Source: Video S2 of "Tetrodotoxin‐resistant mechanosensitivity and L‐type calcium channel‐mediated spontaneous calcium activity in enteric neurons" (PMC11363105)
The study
The authors image calcium in the enteric nervous system of explanted mouse gut from embryonic to postnatal stages and in adult colon, and test how drugs and mechanical stimulation affect it.

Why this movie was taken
It is part of the description of spontaneous activity at E18.5 and its dependence on voltage-gated sodium channels. Gut from Ht-PA::Cre; GCaMP6f embryos expresses the calcium reporter (green, brighter when calcium rises) in neural crest derivatives (neurons, glia, progenitors); in some embryos smooth muscle also expresses it. The caption says duodenum; the title card says duodenum and jejunum. The gut is pressed gently against the dish by a thread in its lumen and imaged by spinning disk confocal (10x, 2 Hz, about 36.5 °C) before and after veratridine (10 µM, keeps sodium channels open) and tetrodotoxin (1 µM, blocks them). The order of sections, and whether they share one sample, is uncertain. Title card first; red clock, probably min:s, 04:07 in the last frame. Scale bar 100 µm.

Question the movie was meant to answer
Does calcium activity in the enteric nervous system change after each drug, and if so how and where?

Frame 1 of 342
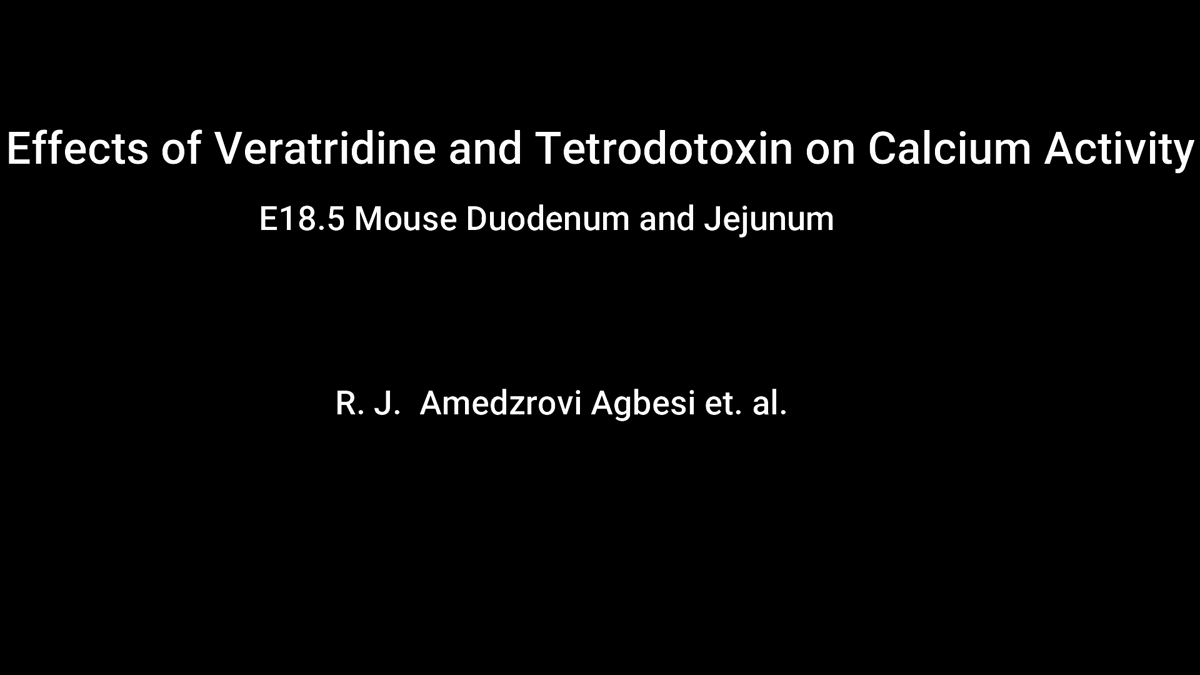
The system is the enteric nervous system of the fetal mouse small intestine just before birth. Its neurons, glia and remaining progenitors descend from neural crest cells that colonised the gut earlier, and by E18.5 they form a network of ganglia joined by fibre bundles, lying mainly between the muscle layers. GCaMP6f reports their cytosolic calcium. In neurons, an action potential carried by voltage-gated sodium channels depolarises the membrane and opens calcium channels, so spikes appear as brief brightenings; glia more often raise calcium by store release, commonly after neurons release transmitters such as ATP. Smooth muscle, where it carries the reporter, can produce its own calcium waves through L-type channels, largely without sodium spikes.

The two drugs push on the same channel in opposite directions. Veratridine stops it inactivating, so it should depolarise neurons and load them with calcium; tetrodotoxin should silence whatever depends on spikes. Activity surviving tetrodotoxin would point to glia, muscle, or neuronal calcium entry that needs no sodium channels. At 2 Hz single spikes will blur together, so the reporter follows bursts.

No tissue is visible yet: this frame is a title card naming E18.5 duodenum and jejunum, so the baseline state remains unknown.

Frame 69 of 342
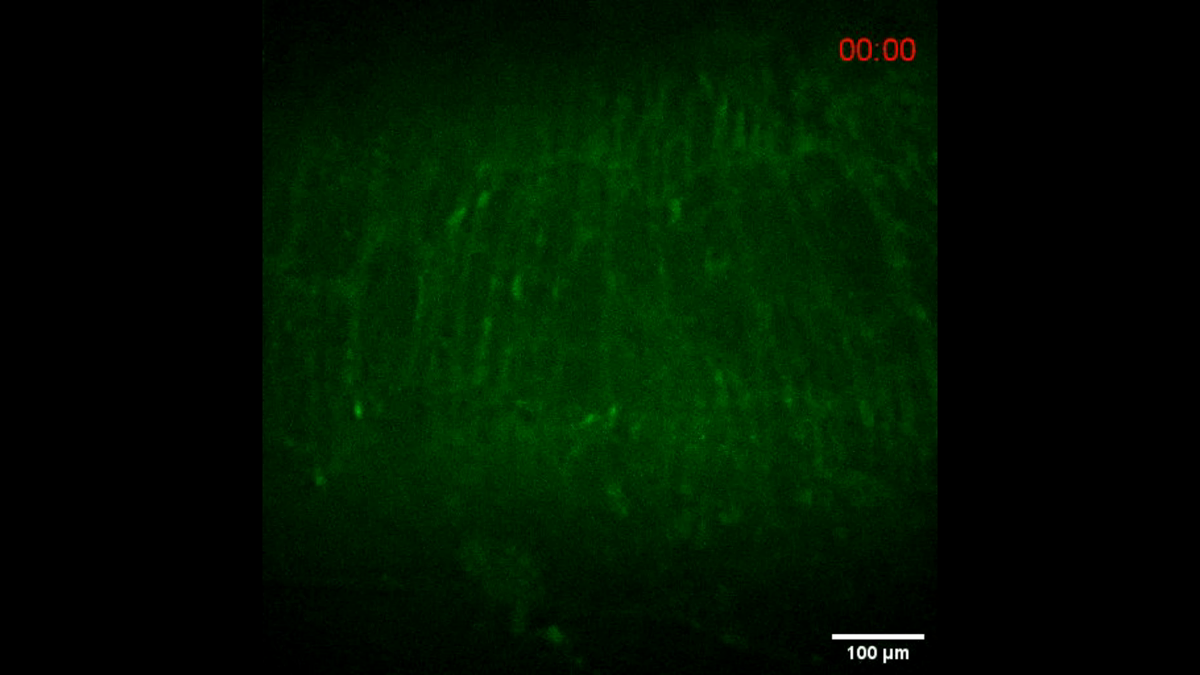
The crest-derived network is now in view at clock zero, and most of its cells appear to sit at low cytosolic calcium. GCaMP6f is dim across the tissue, with a scatter of brighter small, often elongated cells, roughly 10 to 25 µm long. A single frame cannot say whether these cells are firing, hold raised resting calcium, or simply express more reporter.

Many thin, near-parallel strands run around the gut, across what is probably its long axis, and some bright cells lie along them. Late in fetal life the mouse plexus is a rectangular grid, with ganglia stretched around the circumference and connecting fibres running lengthwise (PMC8206791), and its neurons gather into circumferential stripes (PMC10170115). The thicker strands are therefore probably the ganglia themselves, and the thinnest may be neurites entering the circular muscle. Reporter-expressing muscle cells would have the same orientation and cannot be excluded.

No drug is named on this frame. It is probably the untreated start, but that is a guess. Brief brightenings of single cells would suggest neurons or glia, while a wave sweeping along the strands would suggest muscle.

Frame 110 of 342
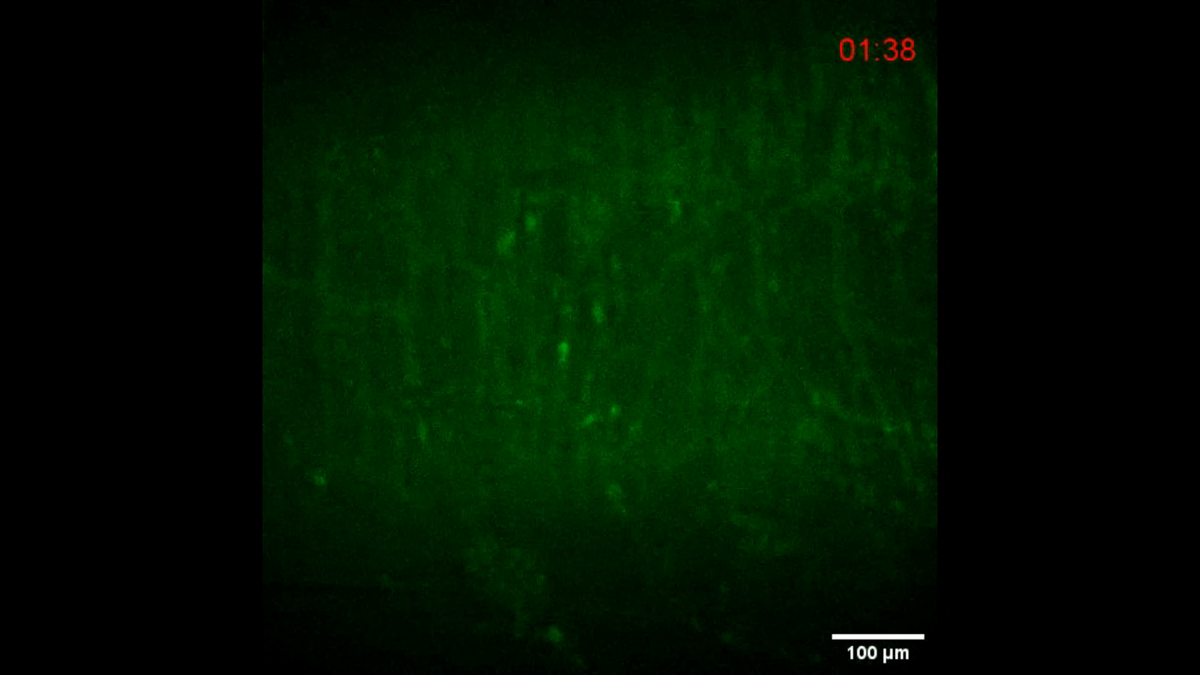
The network fires little while the gut wall moves. Up to about 01:23 only some 14 brief, mostly weak single-cell brightenings appear across the field, such as one lasting about 5 s near 00:26. One small strand cell behaves differently: it brightens by 00:16, is brighter still by 00:24, and stays bright to 01:38 as it travels with its neighbours. Sustained calcium elevation could explain this, though a focus shift could contribute. No synchronous rise across the network or calcium wave along the strands is visible.

Between about 01:23 and 01:36 the strands and the cells on them slide some 85 µm along the probable gut axis, at up to roughly 10 µm/s, while several bright cells elsewhere move only a few micrometres. The layers are therefore shearing past each other, most simply because smooth muscle contracts or relaxes while tissue pressed to the dish is held. Early fetal contractions are myogenic, but in mouse small intestine at this age tetrodotoxin abolishes clusters of contractions that depend on nerves (PMC10418201), so this movement alone cannot say whether neurons commanded it. The strands' faintness at 01:38 could be focus loss rather than falling calcium.

With no drug named, this cannot yet be assigned to either treatment.

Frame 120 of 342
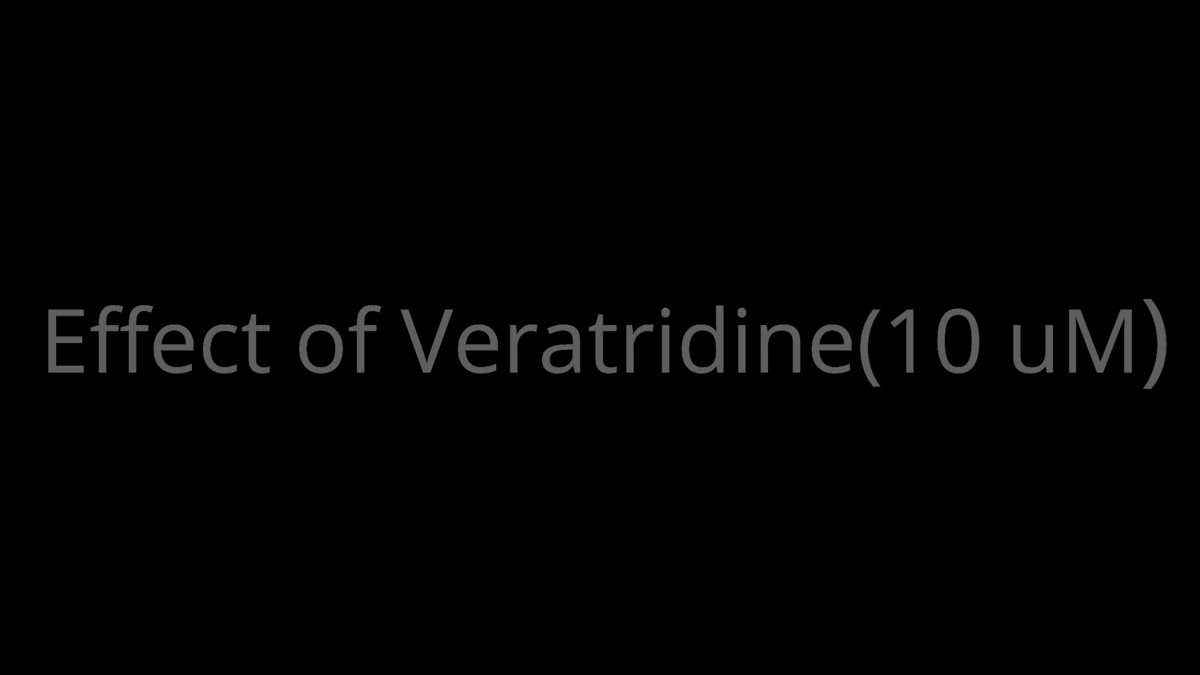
The experiment now turns to holding sodium channels open: a title card announces veratridine at 10 µM, and no tissue is visible. The section just ended was therefore probably the untreated baseline, as guessed earlier, although the card does not say whether the same gut follows. On that reading, the E18.5 network at baseline was quiet but not silent: scattered single cells brightened briefly, one cell brightened lastingly, and the gut wall moved without any visible network-wide calcium rise.

Cells that respond next by staying bright would fit neurons with functional sodium channels, since veratridine should keep them depolarised and calcium channels open. Repeated short flashes would instead suggest that neurons repolarise between bursts. Delayed brightening in neighbours would suggest glia answering released transmitter. Stronger wall movement could mean that nerves are driving muscle, but the baseline tissue already moved, so movement alone would not show this.

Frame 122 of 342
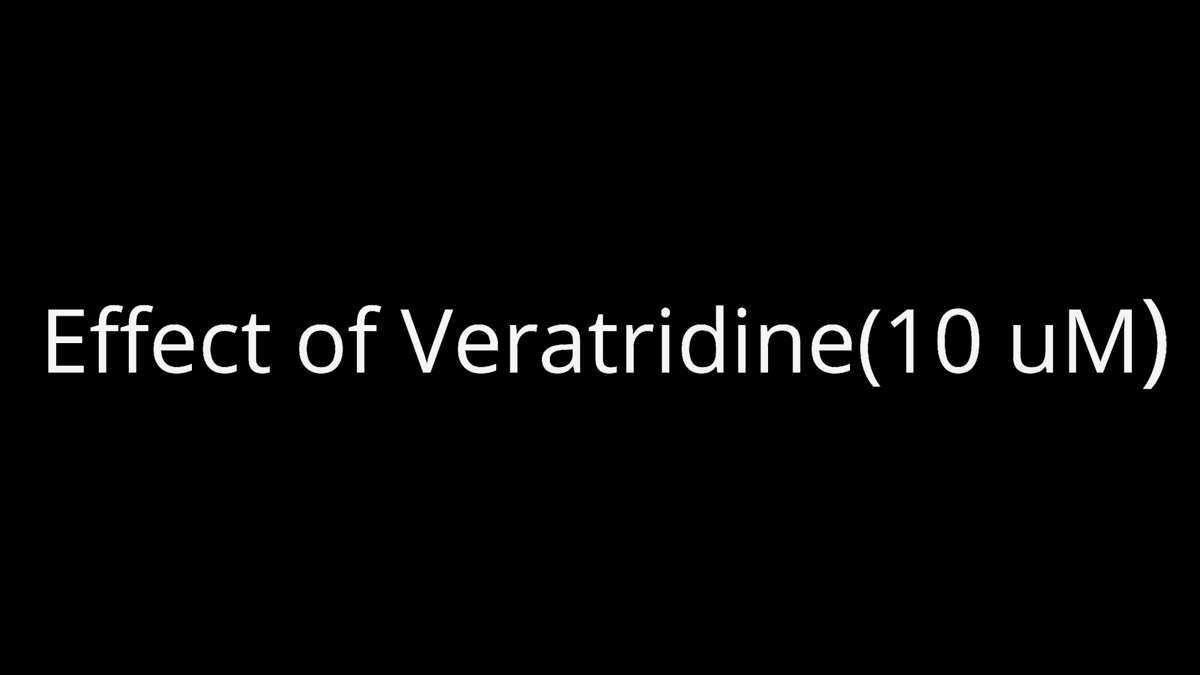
The enteric network is still out of view, so nothing new can be said about its calcium: the veratridine title card simply finishes appearing, and no tissue or clock is shown. Whether the neurons have already met the drug, and for how long, therefore remains unknown.

That timing matters for reading what comes next. If recording starts as the drug arrives, responsive neurons should go from dim to bright on screen as their sodium channels stay open. If it starts later, they may already be loaded with calcium, or may have fallen quiet, because prolonged depolarisation can inactivate the remaining unmodified sodium channels and calcium channels. A bright first frame would then be hard to separate from strong reporter expression unless the same cells can be recognised from the earlier section.

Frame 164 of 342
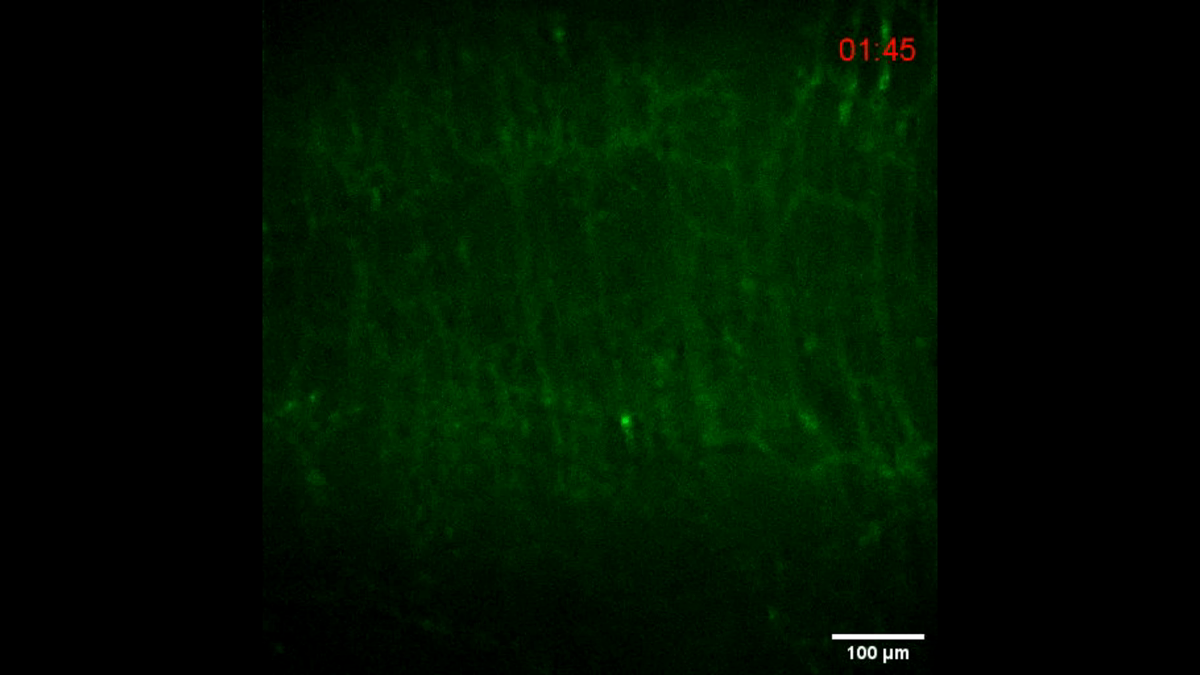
The veratridine section continues on the same gut, and its network shows no widespread calcium load at first view. The clock reads 01:45, seven seconds after the last baseline moment, and the same landmark cells reappear about 330 µm further along the gut axis. So the recording runs on across the card, with the whole gut shifted in the field, perhaps disturbed or refocused as the drug was added. Roughly half of the baseline stretch is still in view, so its activity can be compared directly.

Most GCaMP6f signal is dim and diffuse, with one small, strongly bright cell and several weaker ones. That does not yet argue against functional sodium channels, since the drug may only just have reached the neurons. The bright cell could be firing, calcium-loaded or rich in reporter; a single moment cannot show a response.

The architecture is clearer than before. Bundles running along the gut link strands running around it and enclose open meshes, as expected of the fetal mouse plexus, whose ganglia are stretched around the circumference (PMC8206791). The sharper view comes from field and focus, so it is not evidence of raised calcium.

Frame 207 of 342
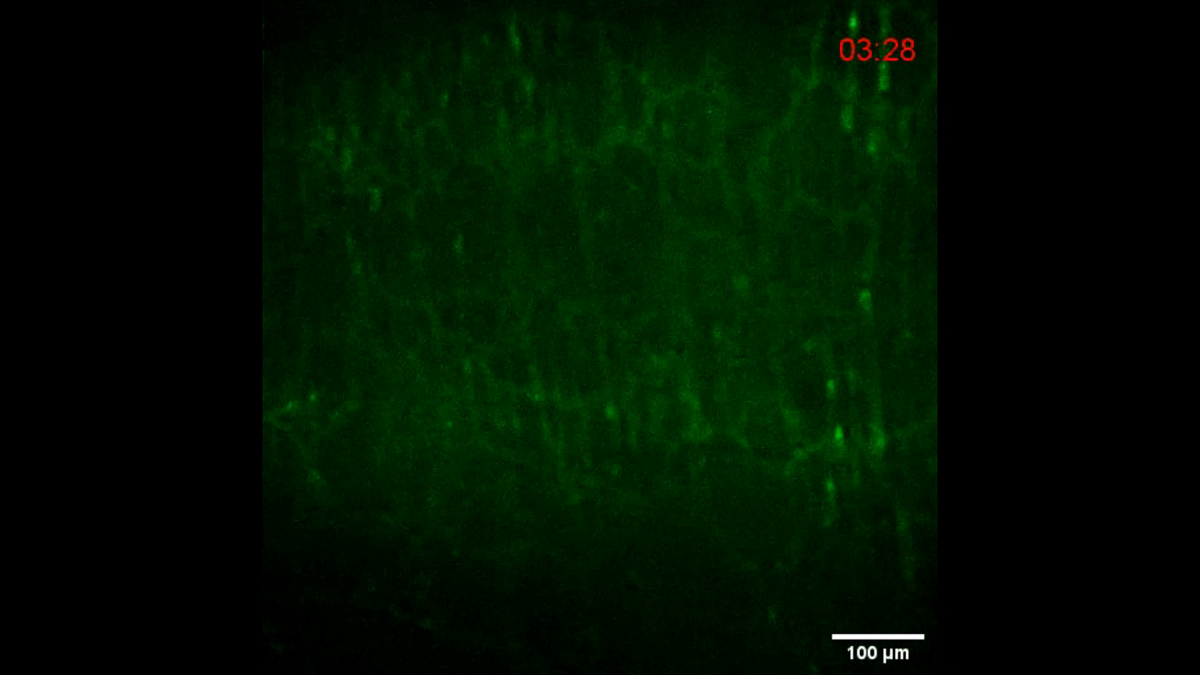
Single cells all over the network now flash repeatedly and out of step, while the field as a whole stays dim. From 01:45 to 03:28 about 70 new bright flashes per minute appear across the field, and most last only about 2 to 5 s: the bright cell at 01:45 is dim within a few seconds, and different cells light at 01:48, 01:50 and 01:52. In the stretch of gut also seen before the card, flashes are several times more frequent than at baseline, and the meshwork hardly shifts, so movement is an unlikely cause.

Many of these cells lie on strands running around the gut. Veratridine probably lets neurons fire in bursts, with calcium cleared between them, rather than holding them loaded. The whole-gut shift at the change of section could also have excited them mechanically, and glia or reporter-expressing muscle remain possible.

One small group acts together. Where a lengthwise bundle crosses the strands, a cell and parts of a neighbouring strand above and below it brighten in the same 2.4 s step at 02:33 and fade by about 02:55. The group lights again from 03:09, now with further neighbours over the next few seconds. Shared synaptic input or transmitter reaching glia would fit. No network-wide load appears.

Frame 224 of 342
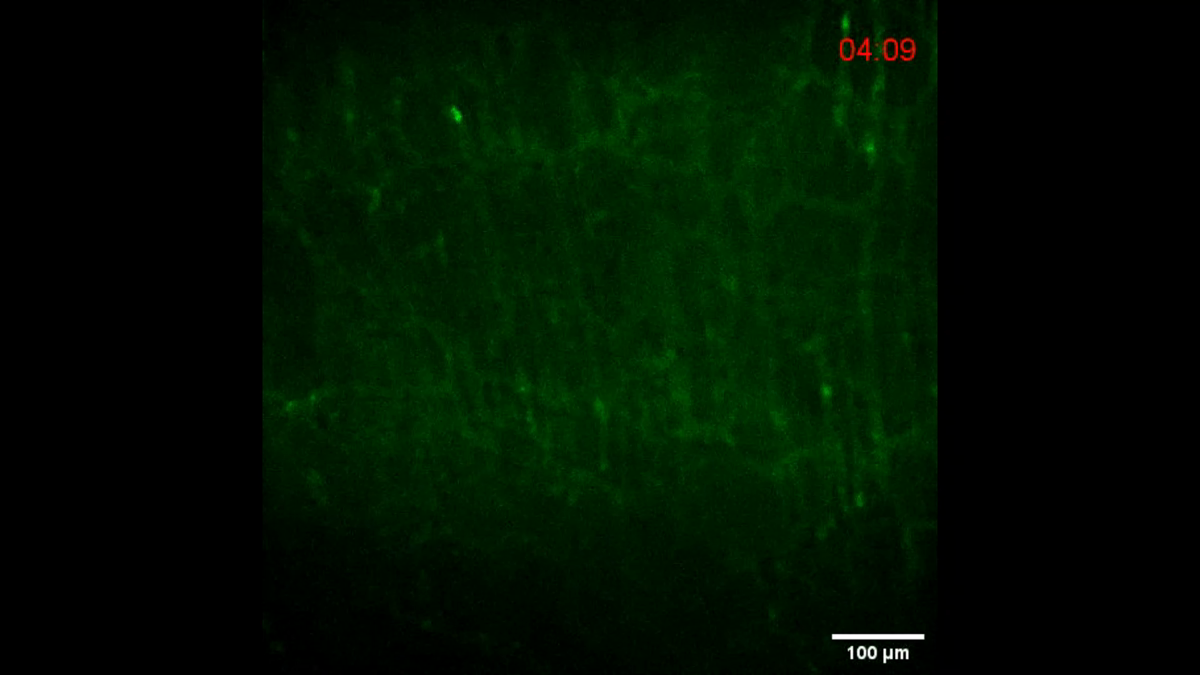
Flashes under veratridine continue cell by cell, at nearly the same pace. About 40 new bright flashes appear between 03:28 and 04:09, somewhat fewer in the last 20 s. One small cell beside the meshwork, on a strand, is dark at 04:04, bright at 04:07 and the brightest in the field at 04:09. That onset, within about 2.4 s, fits a neuronal burst or a glial store release; its decay is not yet seen. No neighbour brightens with it, so there is no sign here of spread along the strand or through a ganglion.

The elongated cells where the bundle crosses the strands, bright at 03:28, are mostly dimmer by 04:09, while cells on the bundle at the opposite edge stay modestly bright, perhaps through stronger reporter expression.

The strands near one side also tilt gradually from about 03:40 while the meshwork roughly holds its place, probably as a muscle layer slowly shears past the plexus. Some of the late dimming and the slower flash count may therefore be focus loss. More than two minutes after the veratridine card there is still no lasting network-wide load, so most reporter cells fire briefly or not at all rather than being held at high calcium.

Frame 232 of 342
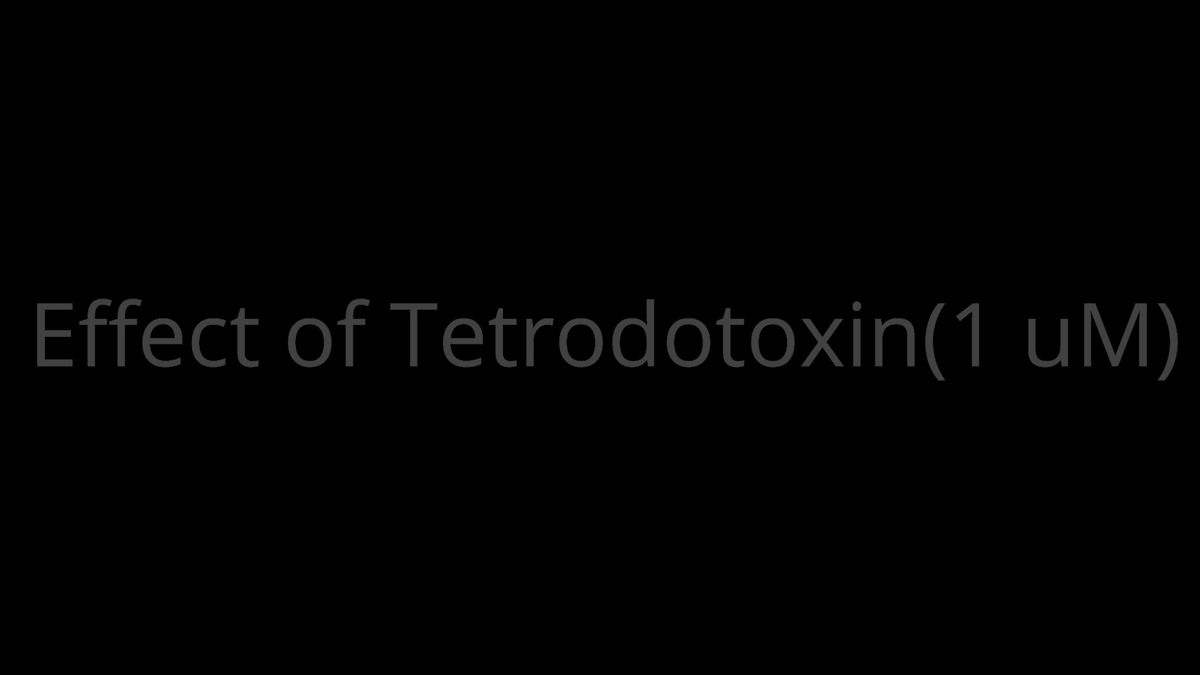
The experiment moves from holding sodium channels open to blocking them: a card announces tetrodotoxin at 1 µM, and no tissue is visible. The network's response is therefore still unknown, and the decay of the cell that flared at 04:09 remains unresolved. The movie's last frame reads 04:07, earlier than that moment, so the clock must step back or restart. The next section is probably a separate recording, perhaps of another gut, and cells may not be traceable across the card.

Tetrodotoxin plugs the outer pore of sensitive sodium channels and, in other neurons, also stops current through veratridine-modified ones. If the scattered flashes came from spiking neurons, they should become rarer. Surviving flashes would favour glia, muscle or sodium-independent neuronal calcium entry, although enteric neurons can also carry tetrodotoxin-resistant channels such as Nav1.9. Continued wall movement would show that muscle can contract without sodium spikes. Because the untreated network fired little in the first section, quiet alone would be weak evidence of block; flashes that stop during the recording would be stronger.

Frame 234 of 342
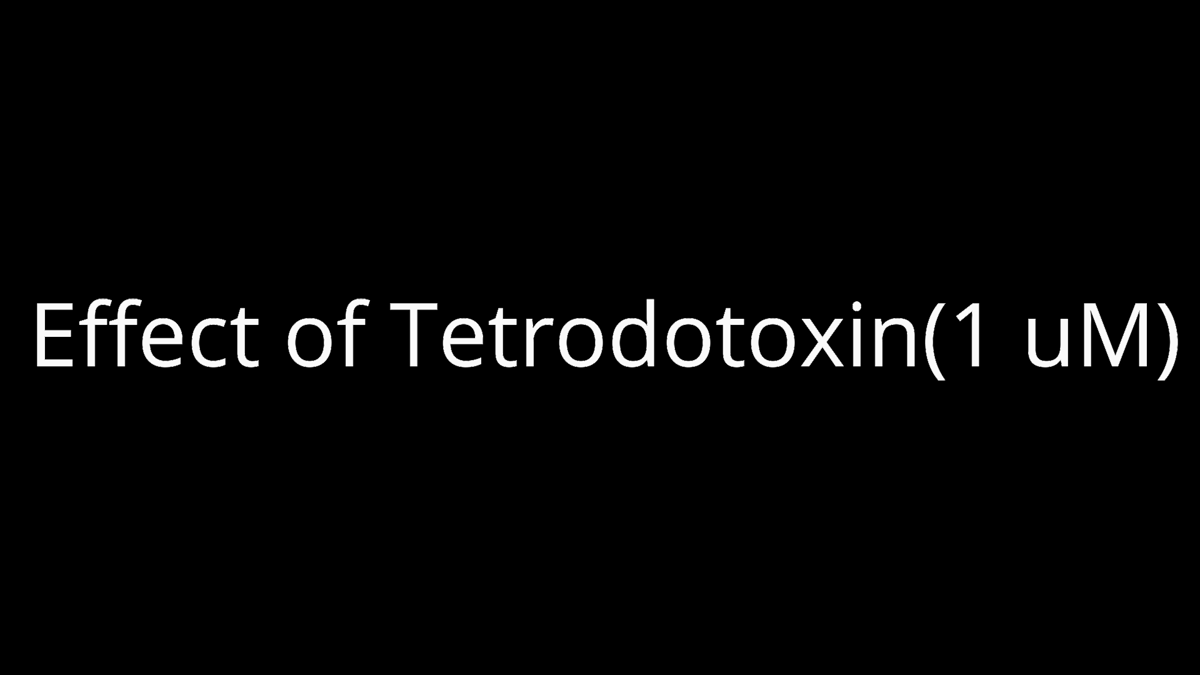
The enteric network remains out of view while the tetrodotoxin card finishes appearing, so this interval says nothing about how its cells' calcium responds to sodium-channel block.

The card names tetrodotoxin alone and does not say whether veratridine was washed out or is still present, which changes what a response would mean. Added on top of veratridine, tetrodotoxin would test whether the frequent flashes depended on drug-opened sodium channels. Given alone, it would test the spontaneous activity, which in the first section amounted to occasional brief brightenings and one lasting one. Block in other neurons usually sets in within minutes of the toxin reaching them. Flashes early in the next section could therefore come from neurons not yet blocked, whereas flashes that persist late would more strongly favour sources that do not need tetrodotoxin-sensitive channels.

